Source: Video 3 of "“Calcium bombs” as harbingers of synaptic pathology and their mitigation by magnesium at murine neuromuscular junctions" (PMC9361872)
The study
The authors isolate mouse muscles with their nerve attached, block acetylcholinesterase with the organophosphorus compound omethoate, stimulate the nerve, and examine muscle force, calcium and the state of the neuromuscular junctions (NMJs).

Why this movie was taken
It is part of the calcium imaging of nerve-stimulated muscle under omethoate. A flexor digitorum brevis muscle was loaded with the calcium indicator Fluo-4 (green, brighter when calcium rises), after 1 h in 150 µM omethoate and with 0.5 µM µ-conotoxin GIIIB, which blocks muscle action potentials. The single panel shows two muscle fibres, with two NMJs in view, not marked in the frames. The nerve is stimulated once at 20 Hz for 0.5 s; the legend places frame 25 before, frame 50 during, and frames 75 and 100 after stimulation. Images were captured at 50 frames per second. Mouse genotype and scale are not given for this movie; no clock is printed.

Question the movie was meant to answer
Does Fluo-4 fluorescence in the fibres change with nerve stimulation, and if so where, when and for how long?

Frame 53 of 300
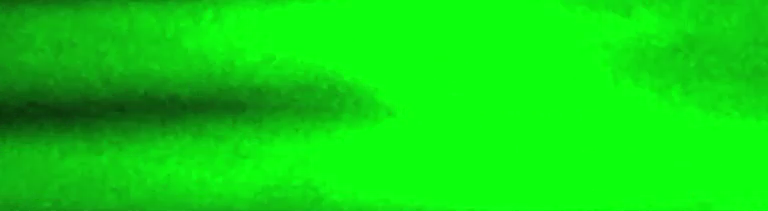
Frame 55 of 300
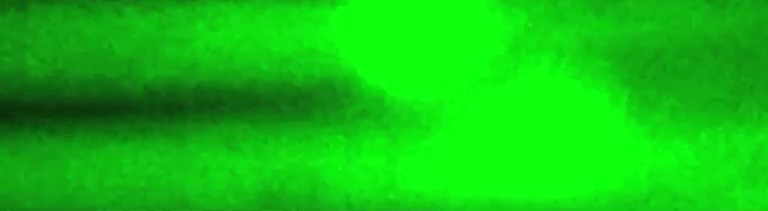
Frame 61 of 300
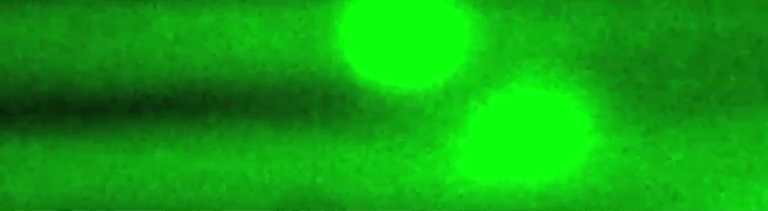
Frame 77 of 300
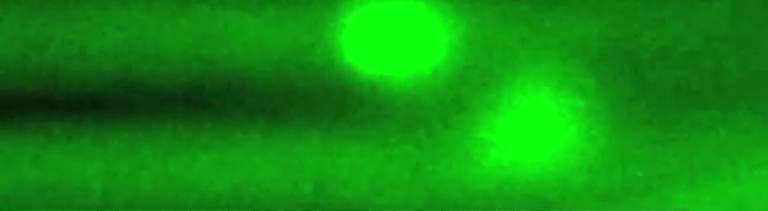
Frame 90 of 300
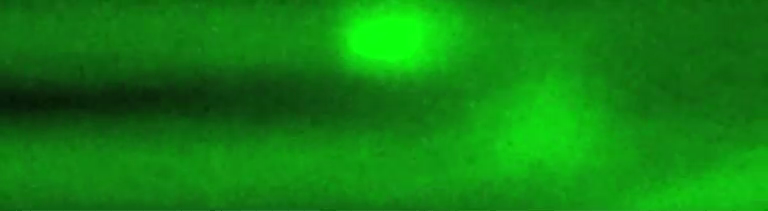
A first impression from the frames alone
Fibre-wide calcium collapses within tens of milliseconds while the junctional signal continues, so voltage may not sustain it. Seen: from frame 53 Fluo-4 away from the junctions falls sharply, and by frames 60-61 one rounded saturated hotspot remains per fibre. Both are still saturated at frame 77. Established: these short fibres are described as nearly isopotential, so a lasting endplate depolarisation should reach the whole cell. Inference: if depolarisation were still driving voltage-gated release, calcium should stay high everywhere. The confinement favours a local source, such as entry through receptors held open by acetylcholine or nearby store release (possibly IP3 receptors). Alternatives are a much higher saturated local peak still decaying, or release machinery that is more sensitive near the endplate.

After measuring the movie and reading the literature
Junction calcium outlasts the fibre-wide calcium signal
In two muscle fibres treated with a cholinesterase inhibitor, calcium along most of the fibre fell steeply within about a tenth of a second of the end of nerve stimulation, while a bright patch at each presumed junction stayed saturated for roughly another 0.6 to 0.9 seconds; the same laboratory has described this contrast for a related drug, and what sustains the patch was not tested.

The muscle here has its acetylcholinesterase blocked by omethoate and its sodium channels blocked by conotoxin. The first reader saw fibre-wide calcium collapse after a half-second train while a bright patch persisted at each presumed junction, and argued that lasting depolarisation should have kept the whole short fibre bright.

The cause could not be tested: there is no voltage recording, no blocker and no unsaturated junction trace. The exact pattern appears in 0 of 5 other movies.

The observation itself holds in 2 of 2 fibres of this movie. From frame 53 all nine off-junction regions fall, eight with a fast phase of about 40-80 ms; 22-35% of the rise is still there at frame 100, so "collapse" overstates it. Both patches are saturated at frame 77, the lower until about 85 and the upper until about 95. Their tails fit 0.28 and 0.74 s; the lower overlaps off-junction fits. Junction/off-junction ratios fall just after desaturation, favouring an extra junctional signal, but the lower ratio later rises again with drift. A higher, clipped peak with the same two-phase decay is disfavoured, not excluded.

Other movies are mixed. In Videos 5-7, one fibre, junction and off-junction both ripple near the stimulus rate during the train; the same test was negative in the main movie. In Video 5 off-junction signal drops to 22-38% of its peak while stimulation continues and the junction stays bright, yet after the train both keep a similar fraction. In Video 6, with raised magnesium, the junction window returns to baseline first; in Video 7 there is no off-junction collapse; in Video 4 calcium grows after the train and spreads. Video 2 keeps a local peak after four of four pulses.

The interpretation cannot be decided. Calcium release depends steeply on voltage (established knowledge), so modest residual depolarisation could be silent along the fibre but effective at the endplate. Receptor calcium entry or local store release would look the same. Video 5 shows extrajunctional calcium falling while impulses continue, so it is a poor voltmeter.

The source paper shows these frames and reports persistence at the junctions, plotting regions that mix junction and cytoplasm; its Discussion names the same candidate mechanisms. The nearest paper opened, on donepezil, describes junctional against extrajunctional traces with this contrast in one fibre (caption only) and calls these fibres isopotential. What is left as new is an off-junction time constant and an argument that the data do not support.

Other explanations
On whether a separate junctional signal exists:
(a) One decay law, higher clipped peak at the junction: about 25% as sole cause. For: off-junction decay has a slow phase; a roughly 3.5-fold scaled copy matches the upper desaturation time; Video 5 fractions after the train are alike; lower tail overlaps off-junction fits. Against: the fast phase alone cannot give 30-45 clipped frames; ratios fall after desaturation in 2 of 2 fibres, though drift and dye nonlinearity could do this. Decisive test (unsaturated junction trace) cannot be run.
(b) Artefact of drift, focus, contracture gathering dye, or glow: about 5% as sole cause; shapes late intensities and patch roundness, but does not explain a fall at train end in both fibres and on both sides of each patch. The remaining 10% is a mixture of these.
On what sustains it, if it exists (all untested, not separable here): (c) residual depolarisation with a more sensitive or more depolarised endplate, about 40%; (d) local source needing no lasting fibre depolarisation (receptor calcium entry, RyR or IP3R release), about 35%; mixture 25%. Video 4 shows a junctional focus growing after the train, compatible with regenerative release, but 1 movie and it becomes fibre-wide.
(e) Two-phase off-junction decay as a drug effect: not needed, control muscle shows it too.

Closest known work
Nearest, opened: PMC9826304 (donepezil, same laboratory; passages; its figures and video not seen). Same: FDB, Fluo-4, cholinesterase inhibited, mu-conotoxin, 20 Hz; Figure S2 caption describes separate junctional and extrajunctional traces from one fibre and persistence of localised endplate fluorescence compared with extrajunctional; calls FDB fibres isopotential and suggests calcium flux through nAChRs may trigger a disproportionate rise. Differs: other drug, 2 s train.
Opened: PMC9361872 (source): same movie, endplate persistence and the same candidate mechanisms; no separate off-junction trace.
Left as new: only off-junction time constants for this movie and the (undecided) argument against voltage. Not opened, cited there: Leonard & Salpeter 1979 (PMC2110484), Hong & Chang 1993 (PMC2175761), Zayas 2007, Zhu 2011.

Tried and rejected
Impulse ripple in the main movie: negative (stimulus-window peaks at 5-11 Hz, none at 20 Hz; clipping and motion). Impulse locking therefore rests on one fibre (Videos 5-7), with post-train windows that begin well after train end. Common-time-constant test at the junction during frames 53-85: cannot be run, clipped; only the tail was tested. Lower-fibre values after about frame 100: rejected, tracked maximum jumps to x=619. Video 7 as a repeat: rejected, second bright region that the paper calls unexplained and slow off-junction rise. Video 5 as a full repeat: withdrawn on recheck, its fibre-wide fall is mid-train and post-train fractions are alike. Searches on IP3 receptors and receptor calcium entry at endplates gave nothing closer; open-access titles and abstracts only.

